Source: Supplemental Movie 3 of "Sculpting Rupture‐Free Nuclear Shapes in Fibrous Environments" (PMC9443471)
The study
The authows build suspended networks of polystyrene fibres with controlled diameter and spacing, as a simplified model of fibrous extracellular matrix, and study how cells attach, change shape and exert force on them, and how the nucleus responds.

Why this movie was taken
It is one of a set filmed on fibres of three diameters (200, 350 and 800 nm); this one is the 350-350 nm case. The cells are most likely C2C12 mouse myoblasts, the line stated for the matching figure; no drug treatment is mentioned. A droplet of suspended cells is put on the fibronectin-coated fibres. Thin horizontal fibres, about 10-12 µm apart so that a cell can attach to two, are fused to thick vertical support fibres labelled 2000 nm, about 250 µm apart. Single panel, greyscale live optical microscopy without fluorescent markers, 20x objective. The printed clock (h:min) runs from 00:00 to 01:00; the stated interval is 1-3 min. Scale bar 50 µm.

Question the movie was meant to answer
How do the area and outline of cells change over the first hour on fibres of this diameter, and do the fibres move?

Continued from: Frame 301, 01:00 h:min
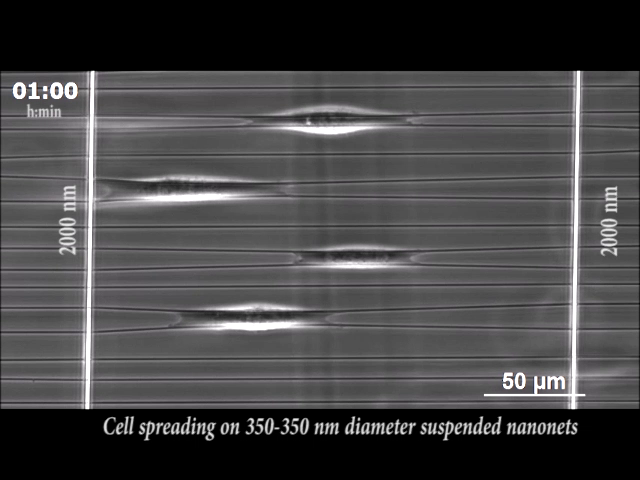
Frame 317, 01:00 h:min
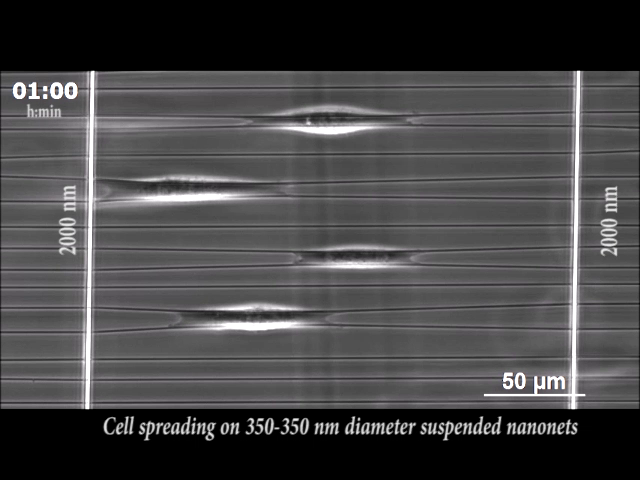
The cells have not advanced beyond their one-hour state: the clock stays at 01:00 and every outline and fibre is unchanged. This is probably one image held on screen, so it does not show that spreading has stopped.

The held image does bear on how area changes. The cells have become roughly three to four times longer, while their widest part has narrowed from about 17-20 to 12-15 µm, so their projected area has grown less than their length, roughly two- to threefold, though bright halos blur the edges and make this approximate. Elongation here therefore combines narrowing across the fibres with a real gain in area, as a rounded body flattens and is redistributed along two fibres.

That redistribution looks incomplete. The uppermost and lowest cells still bulge in the middle with strong halos, so their centres are probably thick, perhaps around the nucleus, which cannot be identified without a label. The smallest cell is more evenly box-like with a weaker halo, so lagging early did not prevent it from flattening.

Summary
Cells, most likely C2C12 myoblasts, settle as spheres about 20 µm across and must spread on fibres with open gaps between them. By 00:06 the first clear extensions run along the fibres. By 00:09 all four fully visible cells are becoming oval, three of them lengthening fastest. From about 00:09 to 00:21 the edges between fibres turn concave, as expected if adhesions hold each fibre and tensed membrane and cortex hang between them. Fibres bend early: the smallest cell's pair dips slightly at 00:03 and clearly by 00:09, and the other pairs follow from 00:09 to 00:12, narrowing until about 00:30, probably through actomyosin contraction passed on by fibronectin adhesions. The smallest cell lags in outline, then from about 00:30 lengthens by roughly 1 µm per minute. All four are still elongating at 01:00, as spindles or a box-like shape roughly 55-90 µm long. Actin probably drives the extensions while contraction shapes the edges and loads the fibres, but the movie shows neither molecule directly.

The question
The movie answers this for outline and fibre movement, and roughly for area. Cells go from round (00:00) to oval (00:09), then to narrow, concave-ended shapes (00:21 to 01:00), lengthening three- to fourfold along two fibres while narrowing across them. Projected area grows roughly two- to threefold, but bright halos blur the margins and no plateau is reached. The fibres do move: by 01:00 each fibre at the left, lowest and smallest cells is bent inward by about 1.5-2 µm, and the closely spaced pair at the uppermost cell by less, while empty neighbours stay nearly straight, so this is not stage drift. Force is not measured and only four cells are fully visible. In the companion movies on 200 and 800 nm fibres, pairs also draw in at cells, so inward bending is not unique to 350 nm; differences between diameters would need more cells.

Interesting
1. The cell that spreads last pulls first. The smallest cell's fibres dip about 0.4 µm each at 00:03 and 0.9 µm at 00:09, when its neighbours' have moved 0.3 µm or less, yet its outline hardly changes until after 00:21. Its lag is therefore unlikely to be a failure to attach; high cortical or myosin tension might hold it round. Moderate confidence in the order, low in the cause with one cell, since its fibres could also be slacker. Test by tracking bending and spreading in many cells, with and without blebbistatin, on fibres of calibrated stiffness.

2. Bending and spreading can separate, but not in the same way in every cell. The left cell's fibres stop bending at about 00:30 while it lengthens by another 30 µm. The lowest cell's keep bending slowly to 01:00, and the smallest cell's rise again after 00:48. Contractile load may level off, or the left cell may be limited by the support it approaches. Moderate confidence. Test with cells at matched distances from the supports.

3. The smallest cell advances by wedge, then fill. A thin wedge runs out along one fibre and the suspended edge follows over the next minutes, first towards the right support (00:36 to 00:45, and again from 00:48), later also towards the left. Moderate confidence. Test with faster imaging of labelled actin and paxillin.

